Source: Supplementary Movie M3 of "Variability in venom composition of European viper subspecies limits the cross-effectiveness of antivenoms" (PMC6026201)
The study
The authors compare the toxic effects of venoms from two European vipers, Vipera aspis and Vipera berus, on cultured neurons and in mice, and test whether two hospital antivenoms counteract them.

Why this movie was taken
It is one of a set of live recordings of primary rat cerebellar granule neurons, 6 to 8 days in culture, each given a different toxin or venom. Here the medium was replaced with a saline containing whole V. berus venom at 35 µg/ml. Companion movies use β-bungarotoxin (a known neurotoxic phospholipase A2) or V. aspis venom. In this assay, neurotoxicity is scored by whether discrete swellings ("bulges") form along the neurites. Single grey panel, apparently transmitted light; no fluorescent marker is described. Inverted microscope, 63x oil objective. Seven frames; the printed clock runs from 0 to 90 min. No scale bar is visible in the frames shown.

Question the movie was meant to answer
Does V. berus venom change the shape of the neurons or their neurites over the recording, and if so, how, when and where?

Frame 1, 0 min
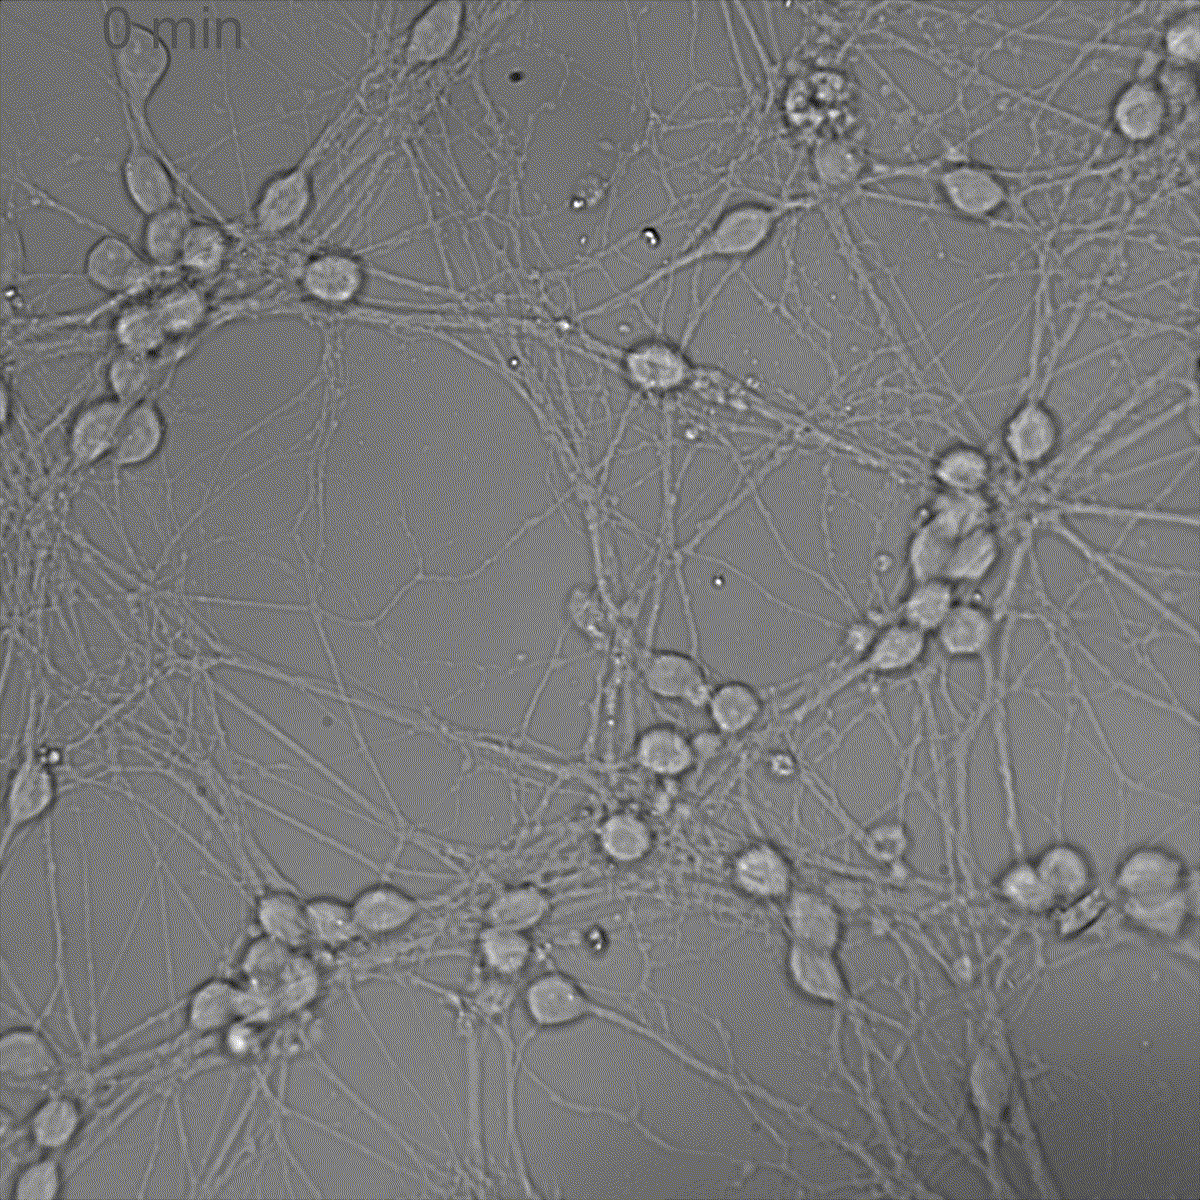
These are cerebellar granule neurons, small glutamatergic cells that, after a week in culture, have settled into clusters of rounded or spindle-shaped somata joined by a dense mesh of axons and fine dendrites. Neurites from different cells run together as taut cables between clusters, while single branches cross the open substrate. Their even calibre depends on microtubules, an intact plasma membrane, low resting calcium, and a balance between vesicle exocytosis and membrane retrieval.

Whole venom tests several of these at once. In other work, snake phospholipases A2 with presynaptic activity split membrane phospholipids into lysophospholipids and fatty acids, which promotes vesicle fusion, impairs retrieval and lets calcium in, so neurites swell at discrete points. Venom proteases could instead loosen adhesion, and membrane-lytic components could swell or rupture somata.

At time zero the network looks largely healthy: most somata have smooth, intact outlines, and neurites in the open areas are thin and continuous, without rows of rounded bulges. The culture is not flawless. One granular, fragmented body, probably a dying cell, lies within the network, and small vesicle-like profiles and beaded stretches sit near some somata and bundles. These predate any visible venom effect, so only new or enlarging swellings should count as a response.

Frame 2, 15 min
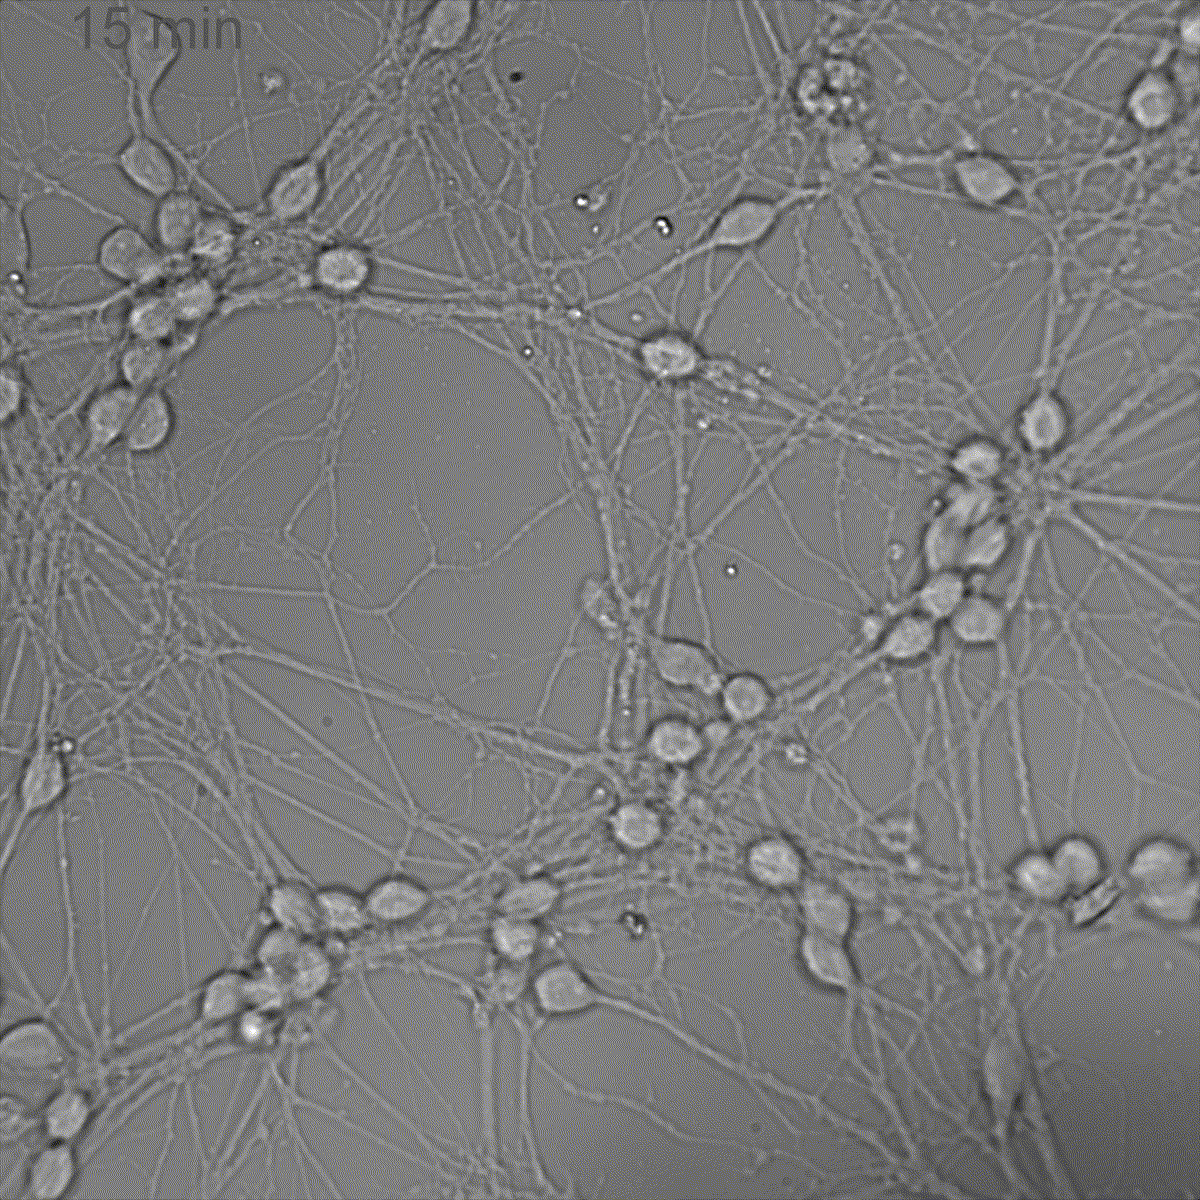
The neurites hold their shape through the first 15 minutes in venom, while the somata begin to draw in slightly. The taut cables between clusters stay attached, and the fine branches crossing open substrate remain thin and continuous, with no rows of rounded bulges. Most somata keep smooth, complete outlines but cover a little less area, about 7% less for the typical cell. A slight focus change accompanies the drift of the field and could produce part of this. One small round profile now clearer beside a central soma is isolated and cannot be counted as neurite swelling.

The direction of the change argues against rapid membrane lysis, which should swell or collapse somata. A small loss of water after the switch to saline, or slight rounding up on the substrate, is more likely. The taut cables also argue against early loss of adhesion. A slower phospholipase action is not excluded: lipid products, vesicle fusion or calcium entry could be building up without altering neurite calibre, but transmitted light cannot show them. The dying cell and the beaded stretches seen at the start persist much as before, supporting their reading as pre-existing damage.

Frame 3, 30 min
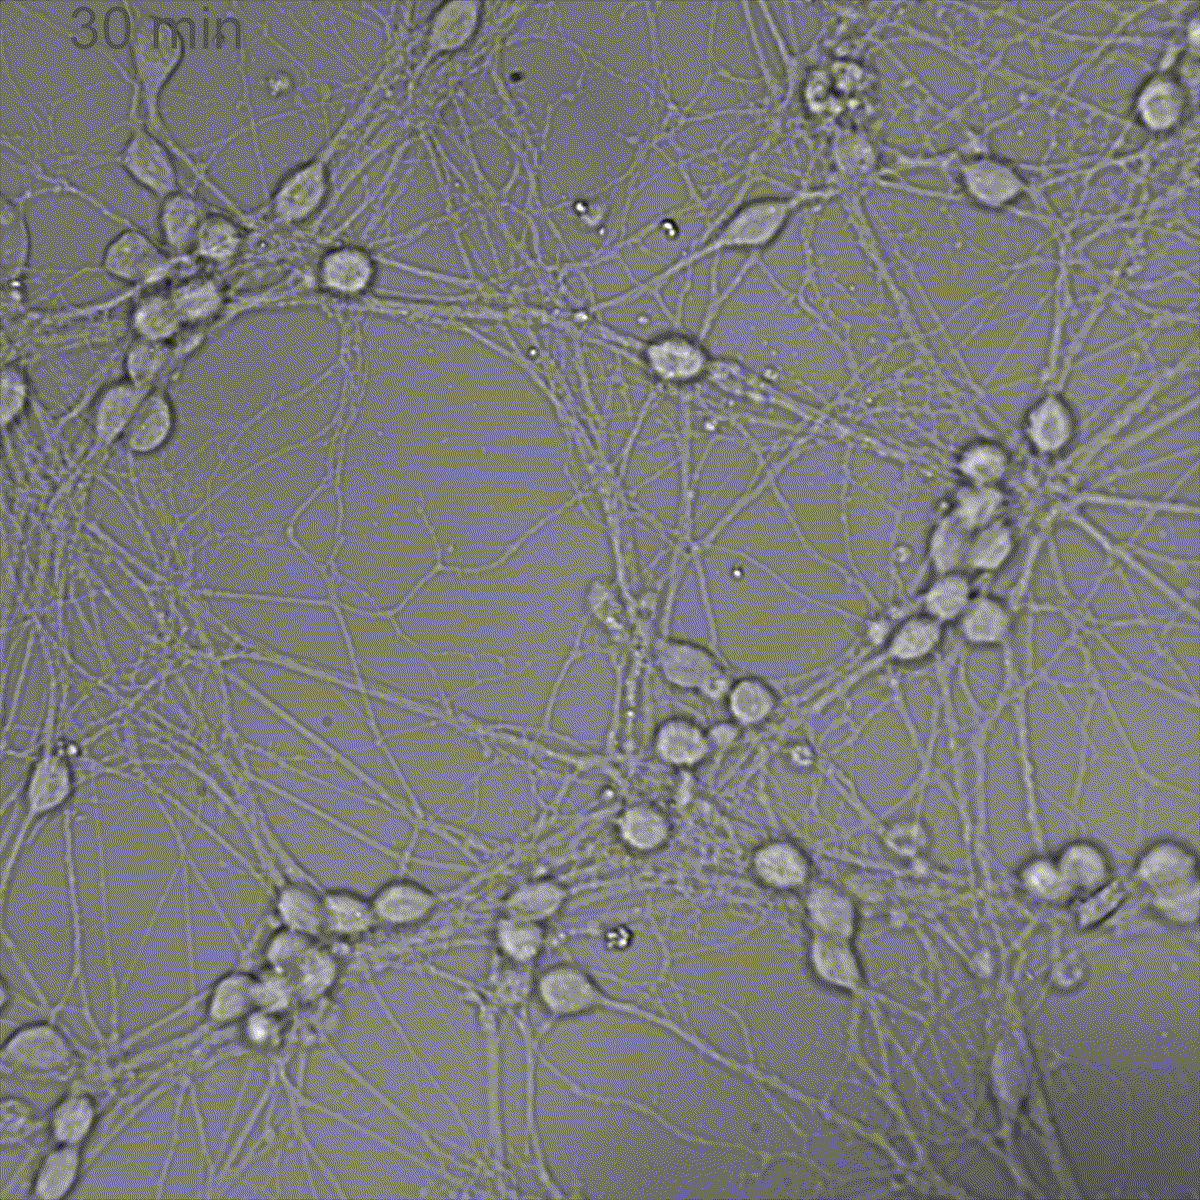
The neurites still hold their form at 30 minutes. Those crossing open substrate stay thin and continuous, bundles between clusters remain taut and attached, and no rows of rounded bulges have formed. Small irregularities along some longer processes were already there at 15 minutes and have not clearly grown. Somata keep complete outlines but go on drawing in, now covering about 11% less area than at the start; focus may add to this, yet most cells share it.

Below the right-hand chain, two fine processes have changed where they meet, forming a new Y-shaped junction. Living axons in culture can zipper and unzip along their shafts as tension and adhesion trade off (PMC5478281), so this probably is ordinary remodelling.

One ring-like body has appeared on a neurite junction below the paired somata near the edge of the network, where the junction was bare at 15 minutes. It is about half a soma across, and could be a membrane bleb or a remnant that settled there. A single such body is not the distributed swelling expected of a presynaptic phospholipase.

Half an hour of intact cables weakens the case for fast venom lysis or proteolytic detachment. Membrane retrieval and calcium control are probably still adequate to hold neurite calibre, though slow lipid hydrolysis below the visible threshold remains possible.

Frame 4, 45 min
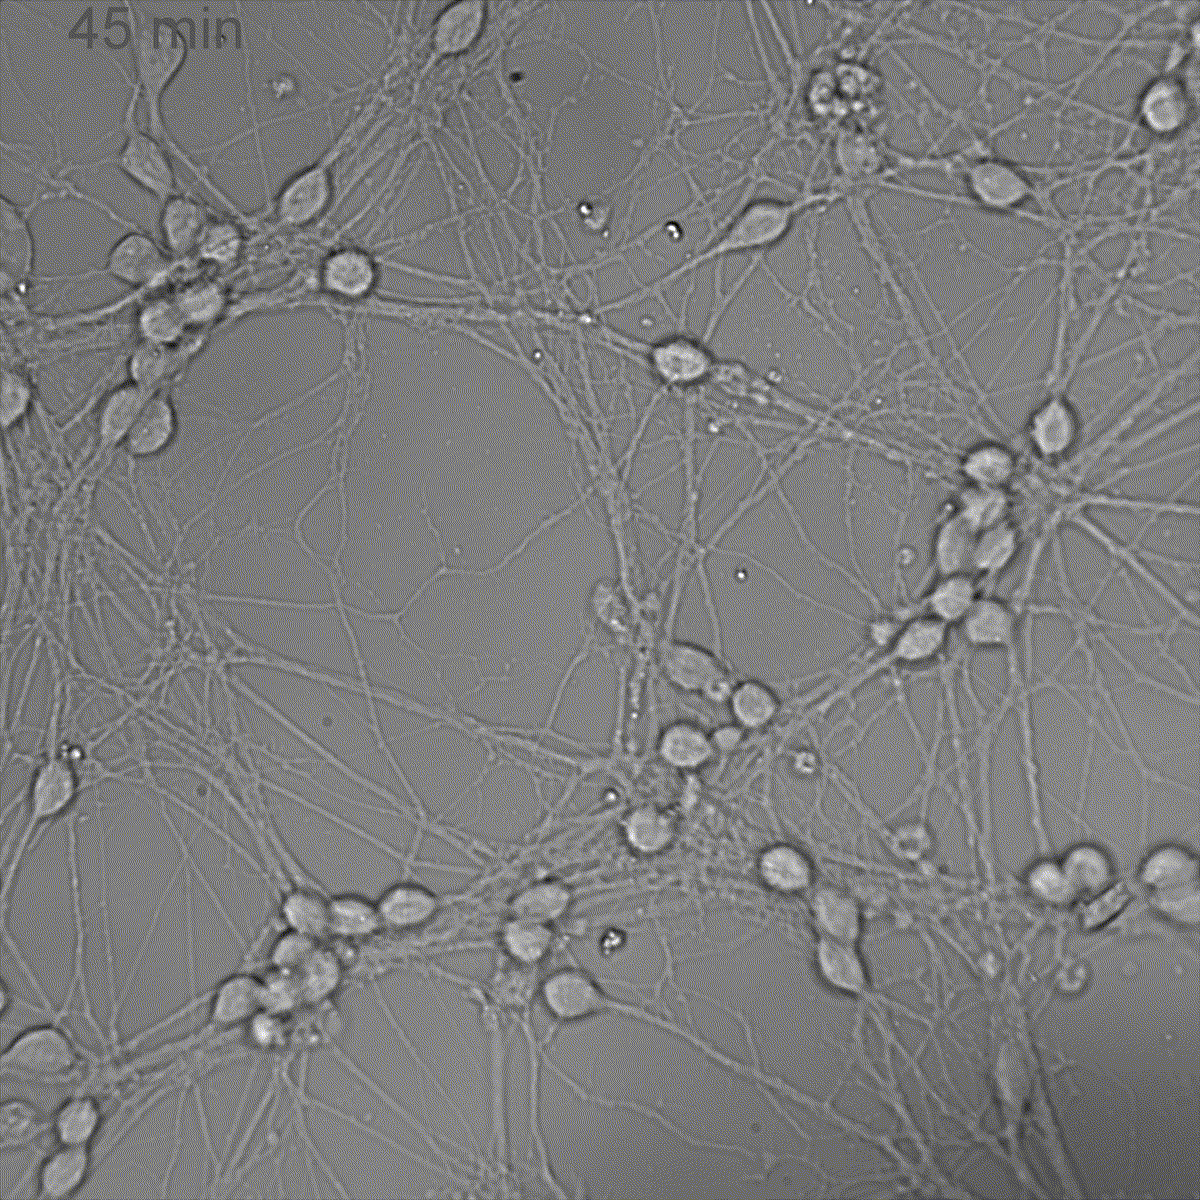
The neurites still show no bulging at 45 minutes. Fine branches crossing the largest open area keep their branch points, bundles stay taut between clusters, and the somata remain smooth. Their slow contraction continues, to about 14% less area than at the start, without rupture. The short beaded stretch beside the granular cell near the central cluster has neither lengthened nor spread to neighbouring neurites, so it still looks like old, local damage. Below the right-hand chain, the new meeting point between fine processes has slid toward the thicker one, as expected if they zipper along each other.

The ring-like body noted at 30 minutes has kept its size and its position relative to nearby neurites. It is therefore probably attached, which makes a freely drifting remnant less likely, and it is not an expanding bleb.

In the companion recordings, β-bungarotoxin and V. aspis venom bead the neurites of the same kind of neuron within 15 to 30 minutes, with knot-like spots more than doubling by 30 minutes. The flat count here increasingly suggests that this venom has little such activity at this dose. Membrane retrieval and calcium control probably still hold, although transmitted light cannot exclude altered transmitter release without a shape change, or a later response.

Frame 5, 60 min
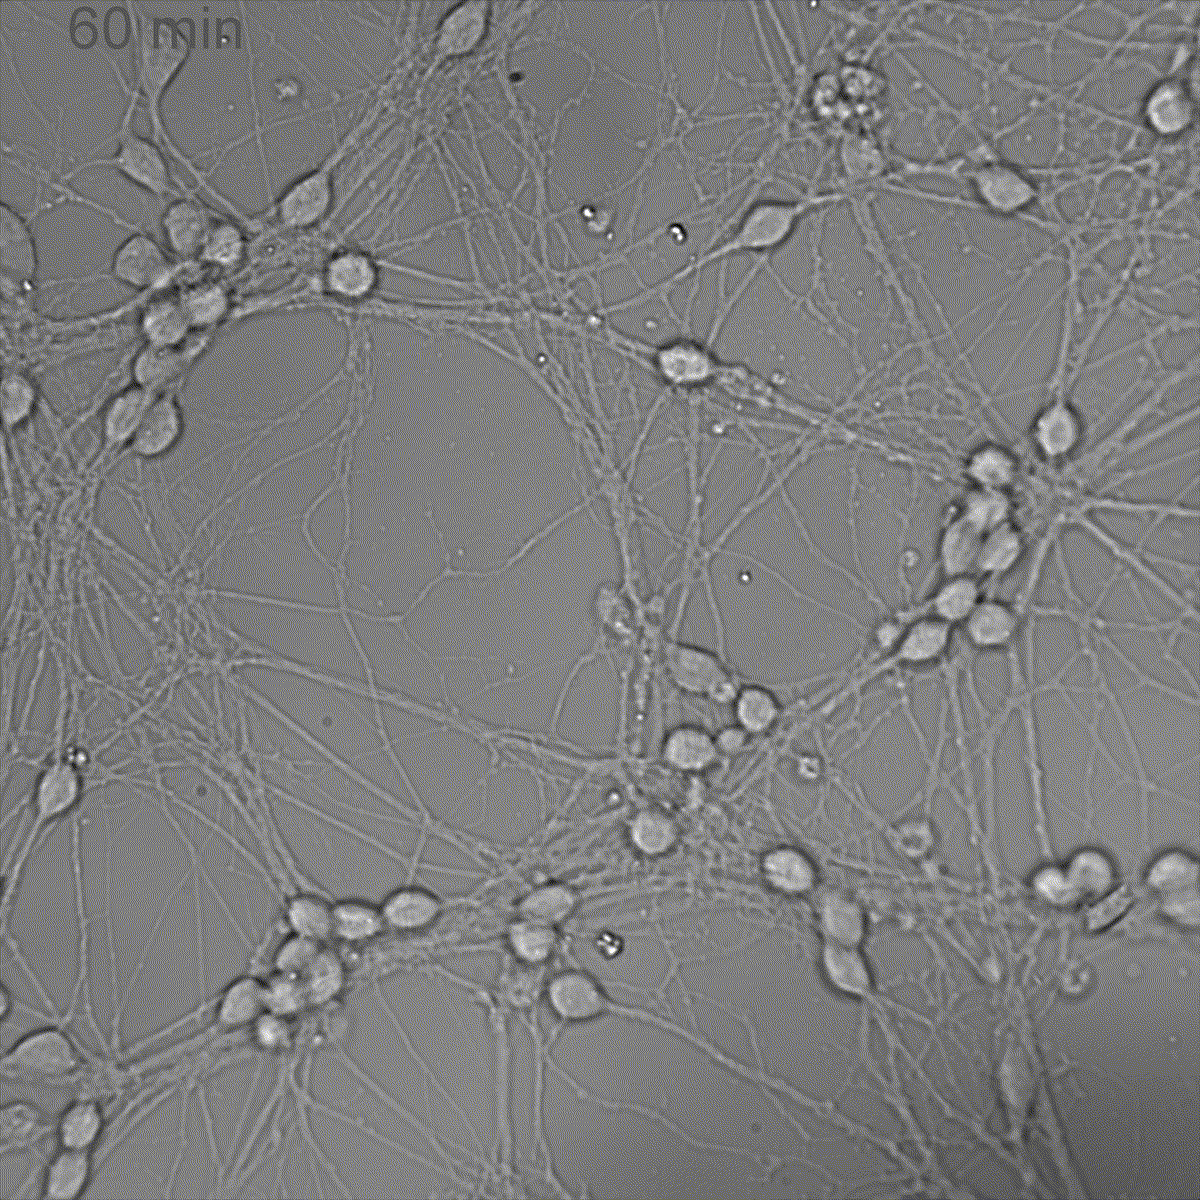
The neurites remain unbulged after an hour in venom, while the somata go on contracting. The typical soma now covers about 18% less area than at the start, and in the chain on the right of the network narrow gaps are opening between cells that had touched, although each keeps its place and a smooth outline. The processes running down from this chain stay attached without gaining rows of bulges. A few dots at neurite crossings look sharper, but they are isolated and no larger than the focus change could explain. The granular dying cell, the beaded stretch and the attached ring-like body also persist without spreading or enlarging.

The contraction is probably not a venom effect: somata contract by a similar amount over the first hour in the companion recordings with β-bungarotoxin, V. aspis venom and other V. aspis venom fractions. Shared conditions such as the saline, evaporation or the warming chamber are likelier causes.

V. berus venom can be rich in phospholipase A2, about a quarter of the protein in Russian V. b. berus (PMC6409582). If the venom used here is similar, enzyme alone is not enough: any lipid hydrolysis is probably too weak, or poorly targeted to presynaptic membrane, to outpace membrane retrieval and calcium extrusion. Shape alone cannot show whether transmitter release is normal.

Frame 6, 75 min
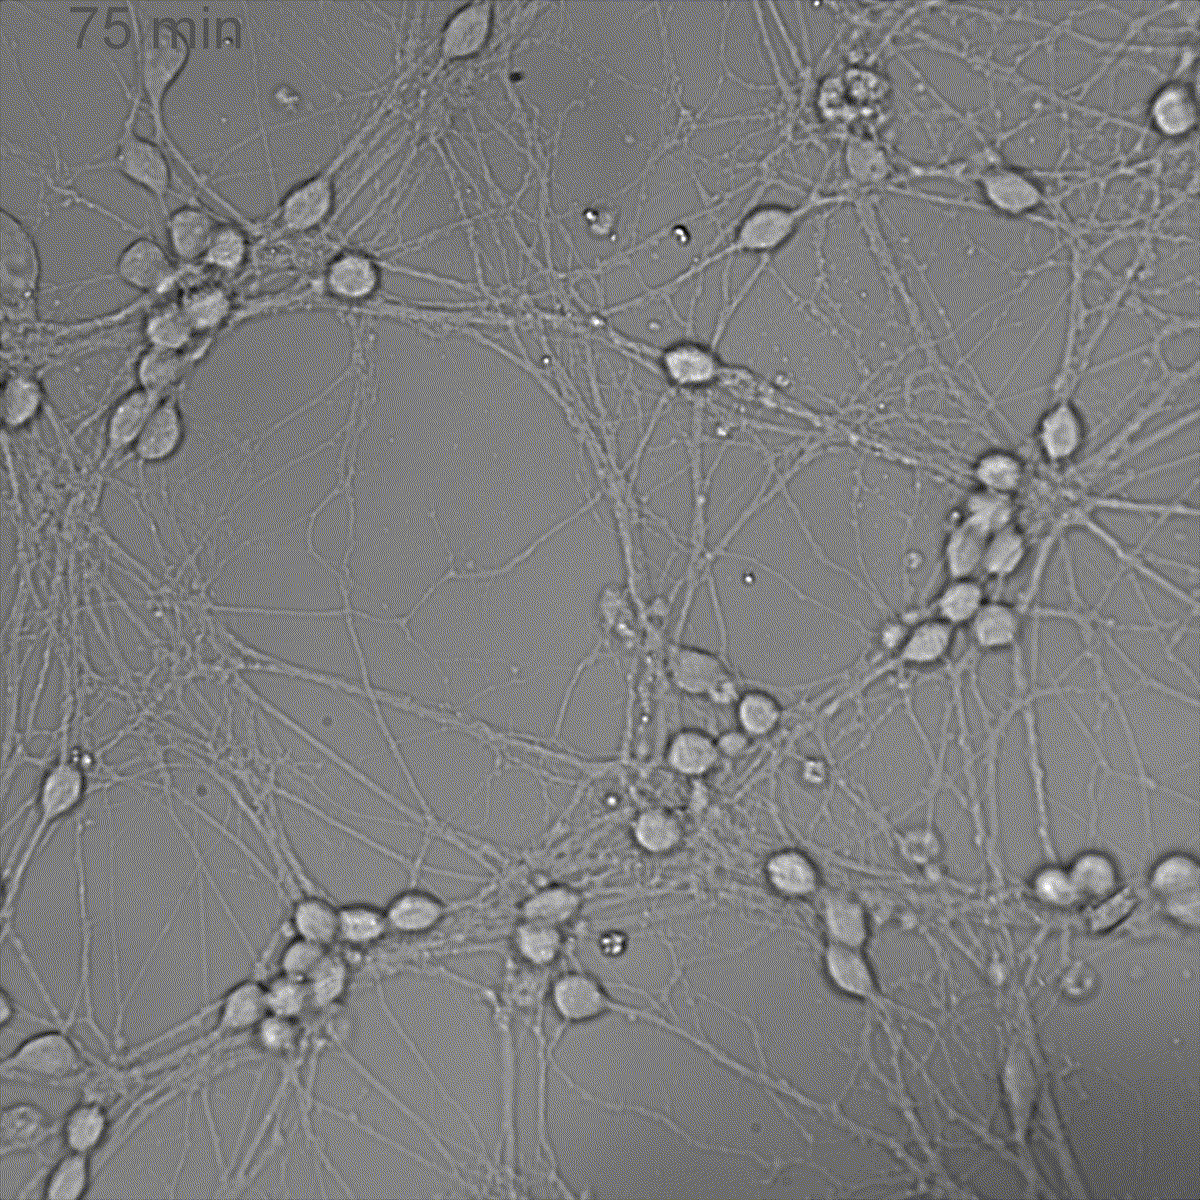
The neurites show no bulging response between 60 and 75 minutes. In the chain of somata on the right, each cell keeps its place and a smooth outline, but the general contraction continues, to about 22% less area than at the start. The long processes below the chain remain attached. Fine processes beside them have again shifted their meeting point, probably as tension and adhesion readjust. In the largest open area, one link of the branched neurite, between its two left-hand branch points, looks thinner than before but remains continuous. One short thickening looks clearer on the cable linking the chain to the central cluster, but it is isolated and could be cargo, a local varicosity or a focus effect.

The granular dying cell holds the same arrangement of vesicles, and the neurites around it remain continuous. It is probably an inert remnant, and its breakdown is not spreading. The ring-like body has not enlarged.

Cumulative lipid damage should become more visible with time, so this further plateau in neurite shape suggests that membrane repair and retrieval are not being overwhelmed. A purely functional effect on transmitter release remains untested.

